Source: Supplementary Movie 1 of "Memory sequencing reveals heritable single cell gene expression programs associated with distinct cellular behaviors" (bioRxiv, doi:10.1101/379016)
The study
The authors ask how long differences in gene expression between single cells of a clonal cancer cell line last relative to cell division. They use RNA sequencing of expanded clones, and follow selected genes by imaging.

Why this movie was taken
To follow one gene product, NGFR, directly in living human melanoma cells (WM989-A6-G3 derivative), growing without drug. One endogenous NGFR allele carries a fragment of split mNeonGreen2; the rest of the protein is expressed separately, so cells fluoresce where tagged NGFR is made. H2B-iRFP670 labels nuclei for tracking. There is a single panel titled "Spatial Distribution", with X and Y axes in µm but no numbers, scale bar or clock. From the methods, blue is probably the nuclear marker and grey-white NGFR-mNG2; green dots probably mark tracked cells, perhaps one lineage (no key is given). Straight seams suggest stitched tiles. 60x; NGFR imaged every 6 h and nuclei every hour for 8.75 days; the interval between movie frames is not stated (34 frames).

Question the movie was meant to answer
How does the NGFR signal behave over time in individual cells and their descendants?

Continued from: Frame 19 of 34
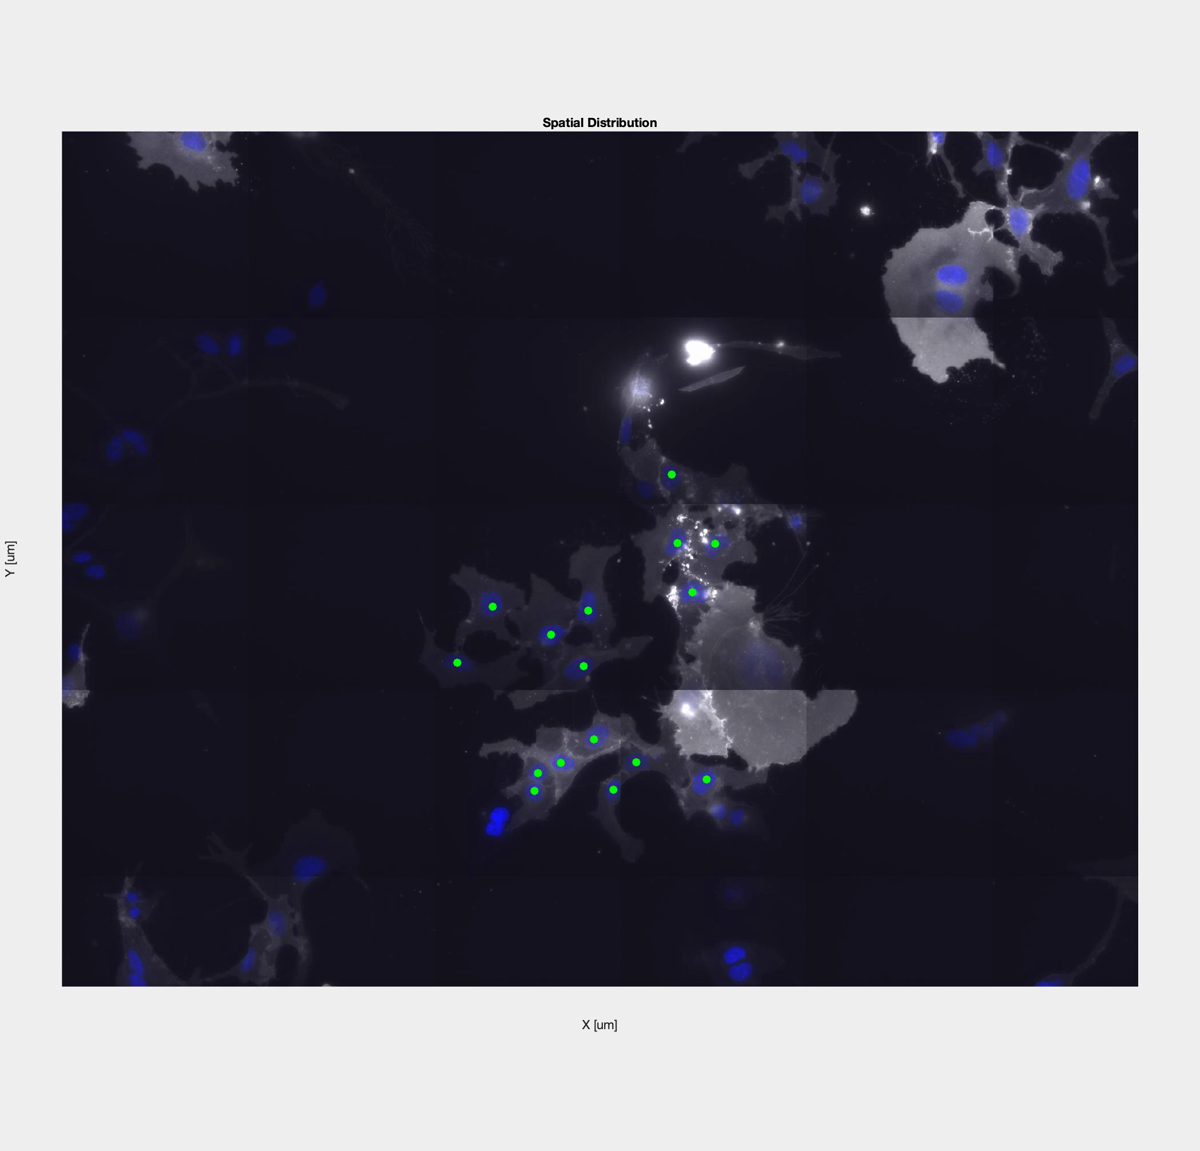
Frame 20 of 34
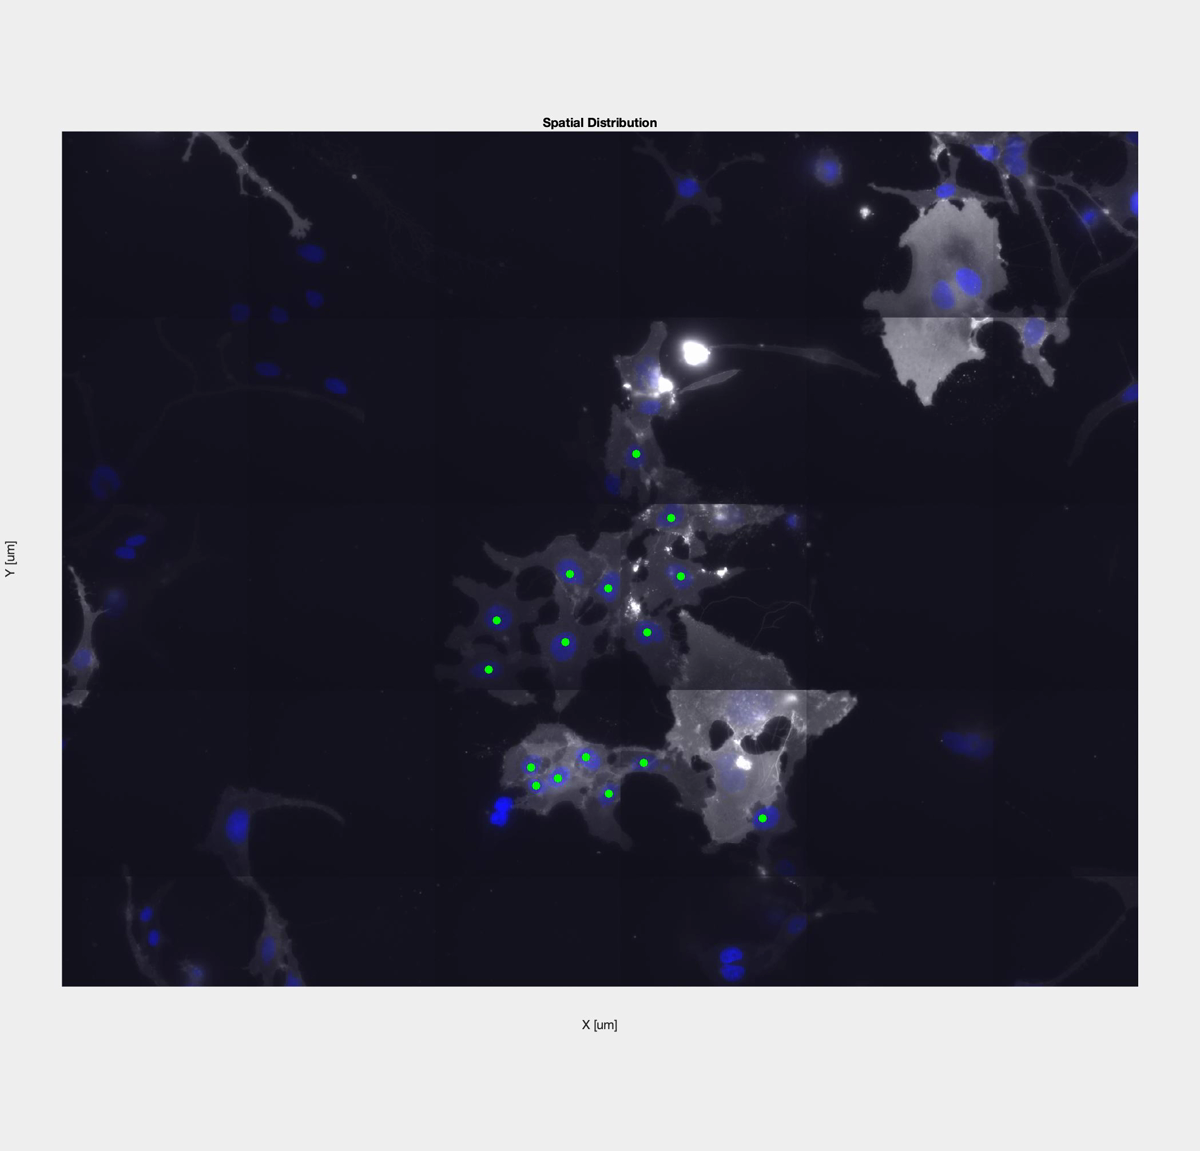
The tracked lineage is rearranging rather than dividing this step: all sixteen marked cells remain, none in obvious mitosis. Upper descendants have crawled into the left group, forming a loose, NGFR-low sheet. As they moved, the intense clumps ended up mostly between cells or on processes rather than around nuclei. This strengthens the debris reading, although vesicles carried inside processes remain possible.

Both NGFR-high sisters stay positive. The smaller has respread downward, so its compaction was transient and the receptor pool persists. It retains one intense spot near its nucleus, perhaps an endosomal or Golgi pool, or engulfed debris. Its lamella now reaches the lone lower-right marked cell, so overlap hides that cell's own level. The larger sister has shifted across the tile seam, making its brightness changes unreliable.

The collapsed body has not respread, further favouring death. The nucleated cell beside it has flattened and is only moderately positive, with bright clumps attached, so much of its earlier glow was probably debris. The binucleate cell remains high and undivided.

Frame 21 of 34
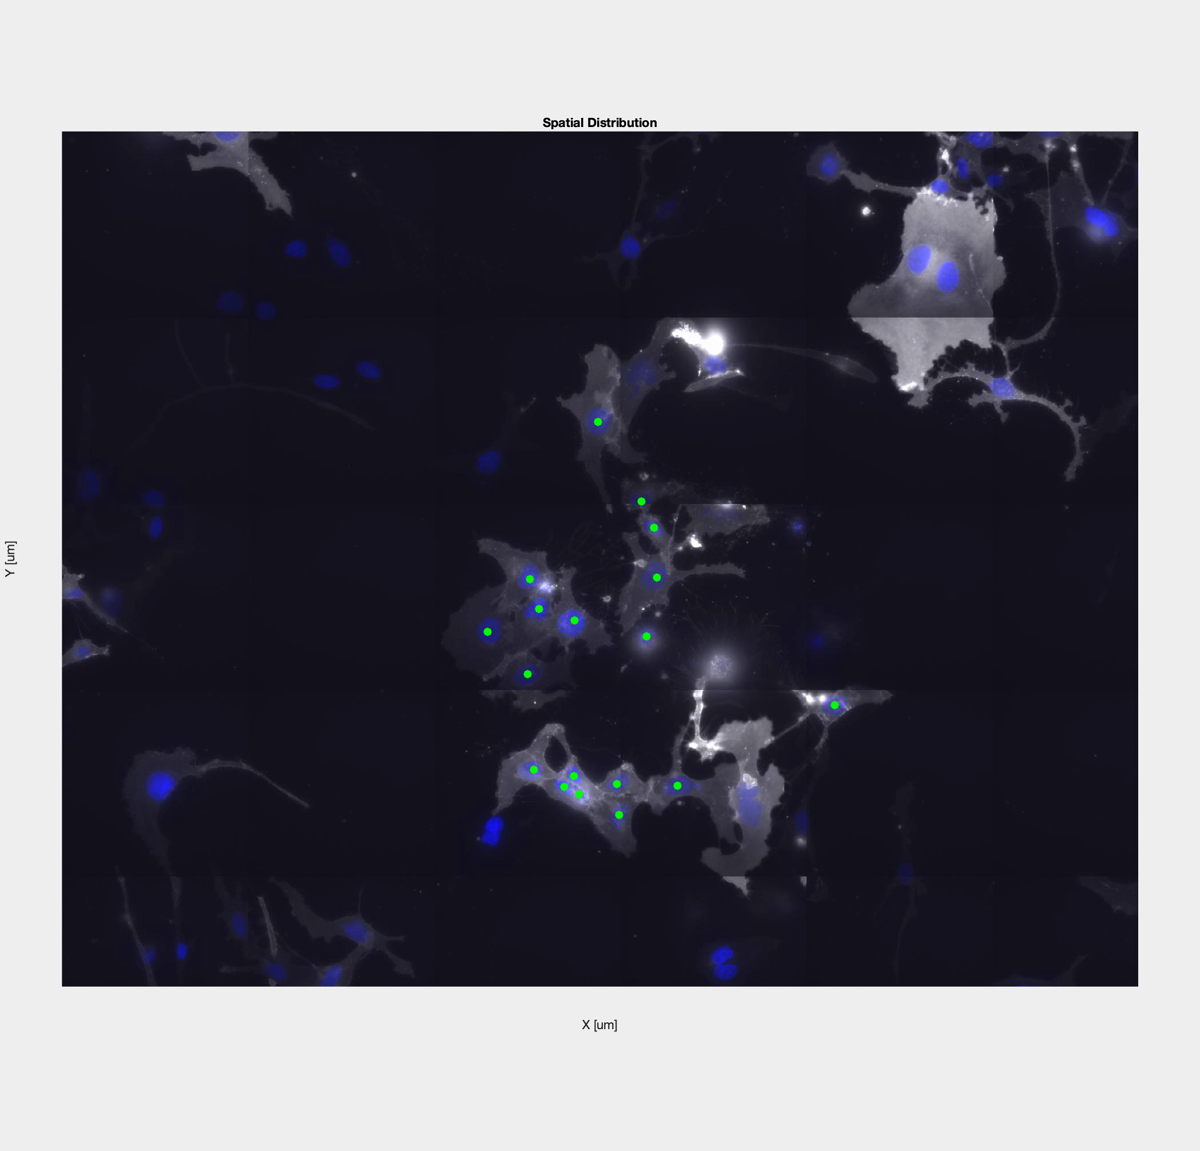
The tracked lineage is starting its fifth round of division: sixteen marked cells are now eighteen, with one cell gained in the upper and left groups and one in the lower group. A close upper pair is probably one set of new daughters. Another marked cell has rounded into a hazy ball, probably entering mitosis, so its glow need not mean more NGFR. The two branches are separating: upper descendants stay modest, while the lower group is roughly one and a half times brighter once tile shading is allowed for.

The larger NGFR-high sister has withdrawn its broad lamella into a round body ringed by fine retraction fibres, much as its mother did before splitting. Mitosis is possible, but no daughters are visible yet. The smaller sister has contracted and stays positive. The lone marked cell seems to have crawled out from it and is only moderately positive, though it carries bright clumps that may be acquired debris.

Near the collapsed body, an upper cell freed of its clumps is dim, supporting debris as the source of its brightness. The binucleate cell remains high and undivided.

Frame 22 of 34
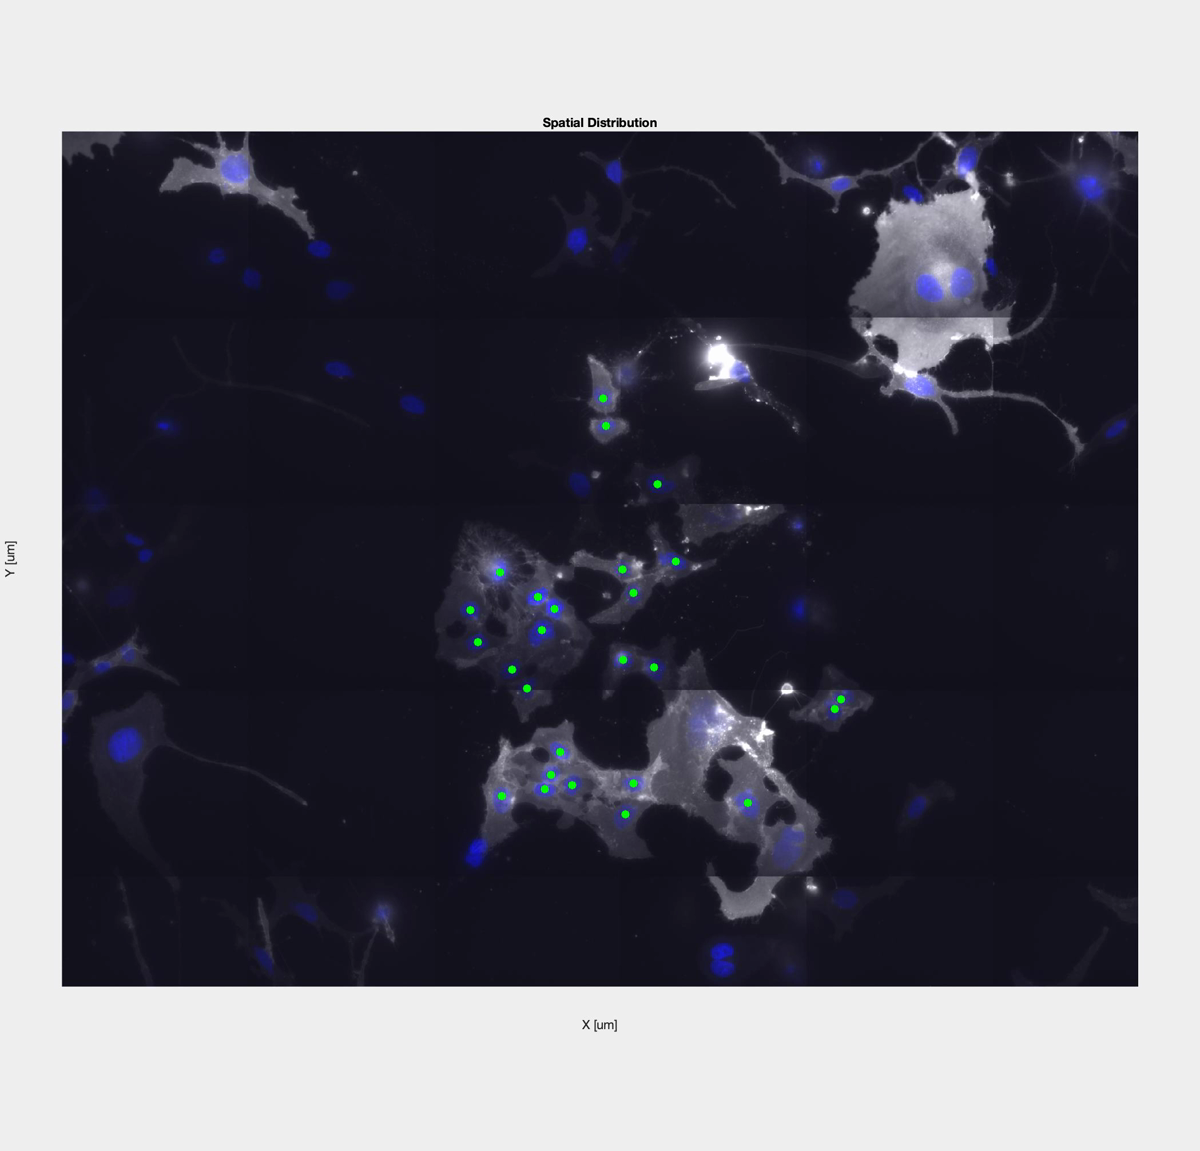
The tracked lineage is well into its fifth round of division: eighteen marked cells have become twenty-six, and several close pairs look like new daughters. The hazy round cell gave way to two dim, spreading cells, confirming that mitotic rounding made it glow. A left-group cell has now rounded over radiating retraction fibres, probably the next to divide.

The lone marked cell became a dim pair without its bright clumps, supporting acquired debris over its own expression. The lower descendants remain about one and a half times brighter than the upper ones after allowing for tile shading, although both are spread. Most of the lower cells descend from one founder daughter and the upper cells from the other, so NGFR level probably differs between branches and is being inherited. One marked cell now lies among the high cells, so its own level is unclear.

The larger NGFR-high sister has respread broadly with one visible, blurred nucleus, so my mitosis reading is not supported; transient contraction or failed division fits better. Both sisters remain high. The undivided binucleate cell is now more than twice as bright per area as when it first flattened, and larger, so it is still building up receptor.

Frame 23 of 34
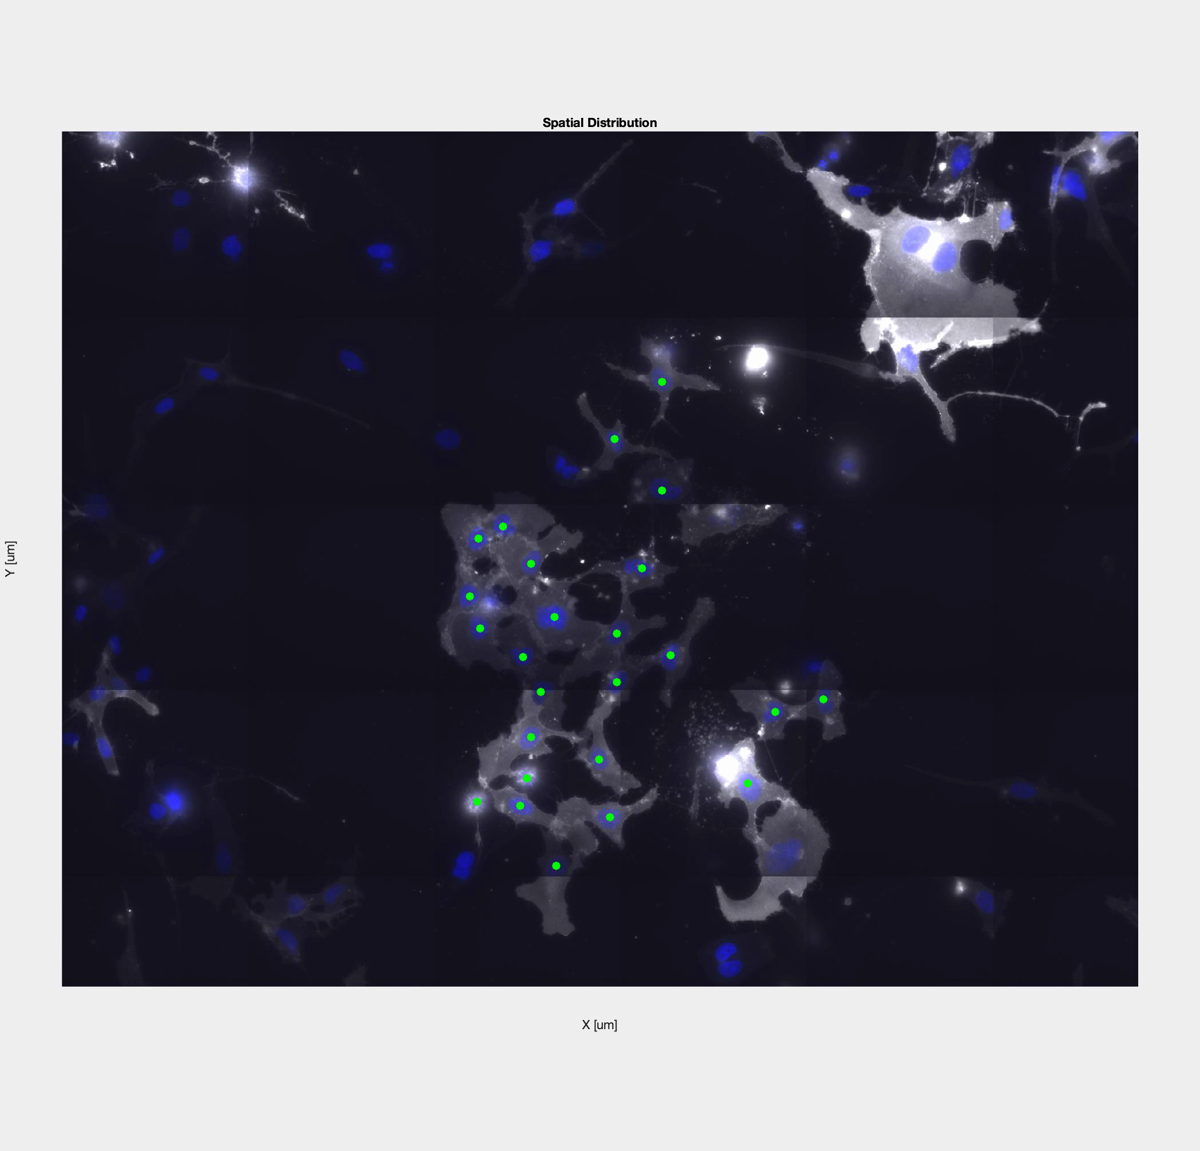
Several NGFR-high cells are collapsing, while the tracked lineage spreads, its lower branch still brighter than its upper. The larger NGFR-high sister lost its broad lamella and became a saturated body, leaving scattered NGFR-positive particles where it had been attached. This resembles the brightest cell's earlier collapse, so death is likely, though mitotic rounding or violent retraction could look similar. An unmarked NGFR-positive cell at the upper left also shrank to a bright round body on beaded, broken-looking processes. Two or three such cells suggest a short life for some high cells, but are too few to link NGFR to death.

The smaller sister stays spread and positive. The marked cell beside the collapsed sister is swamped by its glare.

The left group's rounded cell probably divided into a close upper pair. Markers nevertheless fell from twenty-six to twenty-five, and an unmarked nucleus lies among that group, so a tracking gap is likelier than cell loss. Two lower marked cells are rounded and bright, probably in mitosis.

The binucleate cell keeps brightening across its whole spread lamella, so receptor synthesis outpaces loss; the extra glow between its nuclei probably marks Golgi or endosomal receptor.

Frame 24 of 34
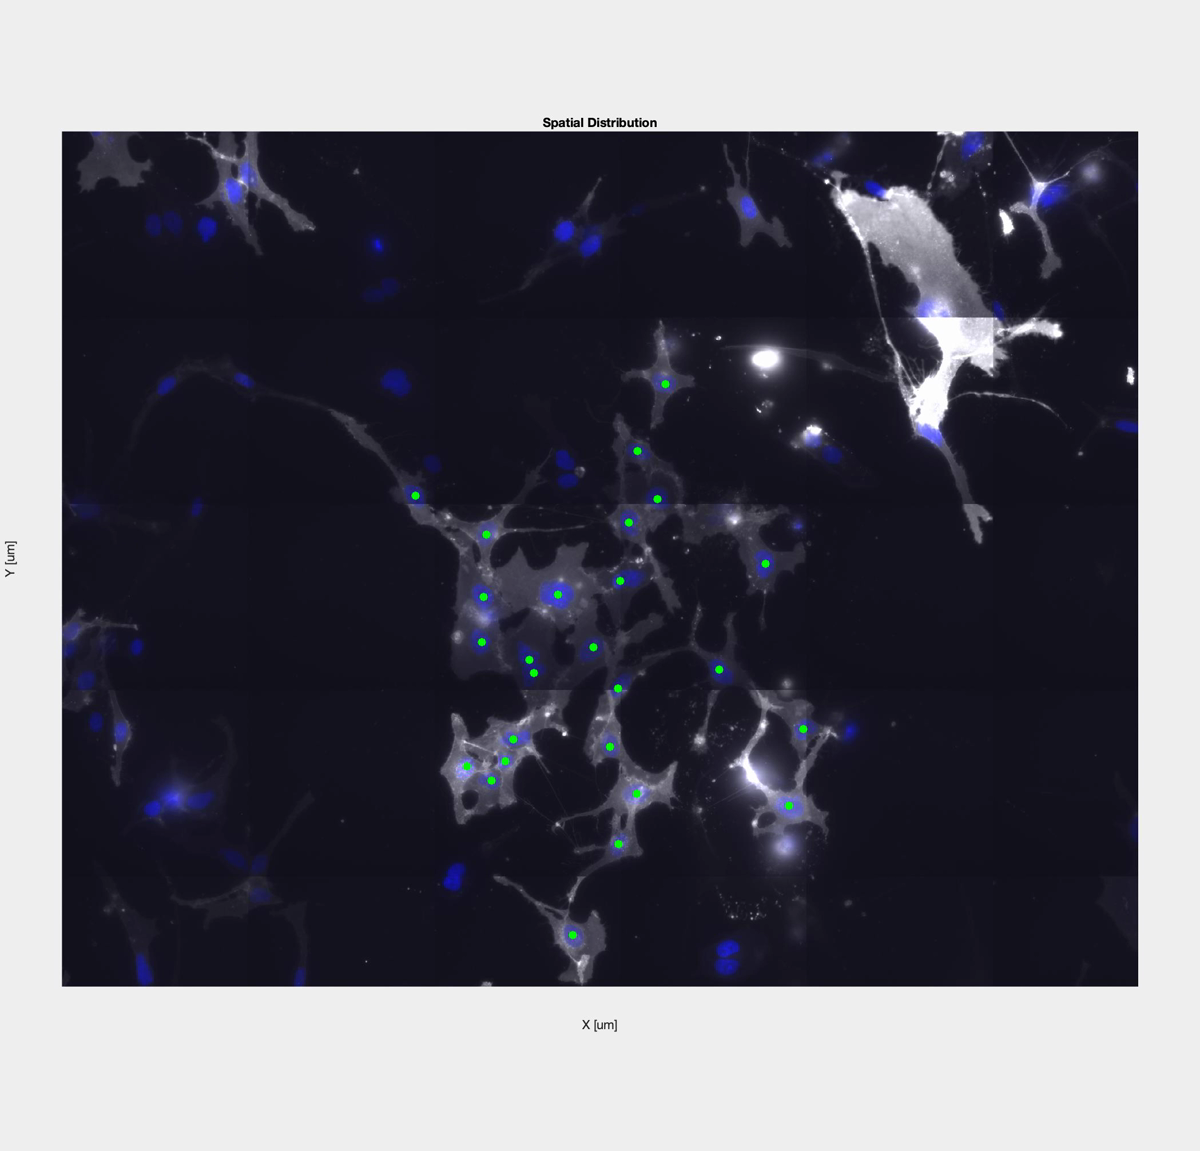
NGFR-high cells are giving up their broad attachment, though not all are dying. The upper-left cell I read as collapsing has respread with two nuclei, so that contraction was probably mitosis; both stay moderately positive, which suggests inherited receptor. In contrast, the smaller NGFR-high sister lost its lamella, leaving particles along its former edge and a blurred body nearby. It may be dying or rounded for mitosis. Her sister's saturated body has shrunk to a bright patch against a marked cell, which is now only moderately positive outside the glare.

The binucleate cell has narrowed into a strap trailing retraction fibres and remains intensely positive. Only one nucleus is clear, but saturation could hide the other. The older collapsed body still has not respread.

The tracked lineage, now twenty-six marked cells, is dispersing. The two bright round cells have flattened and dimmed, fitting mitotic rounding or recent division, although that cluster gained no markers. Upper descendants have reached a modest level, and lower-branch cells hold about half as much receptor again per cell after allowing for tile shading. Both lie well above most unmarked cells, so the lineage is no longer simply NGFR-low.

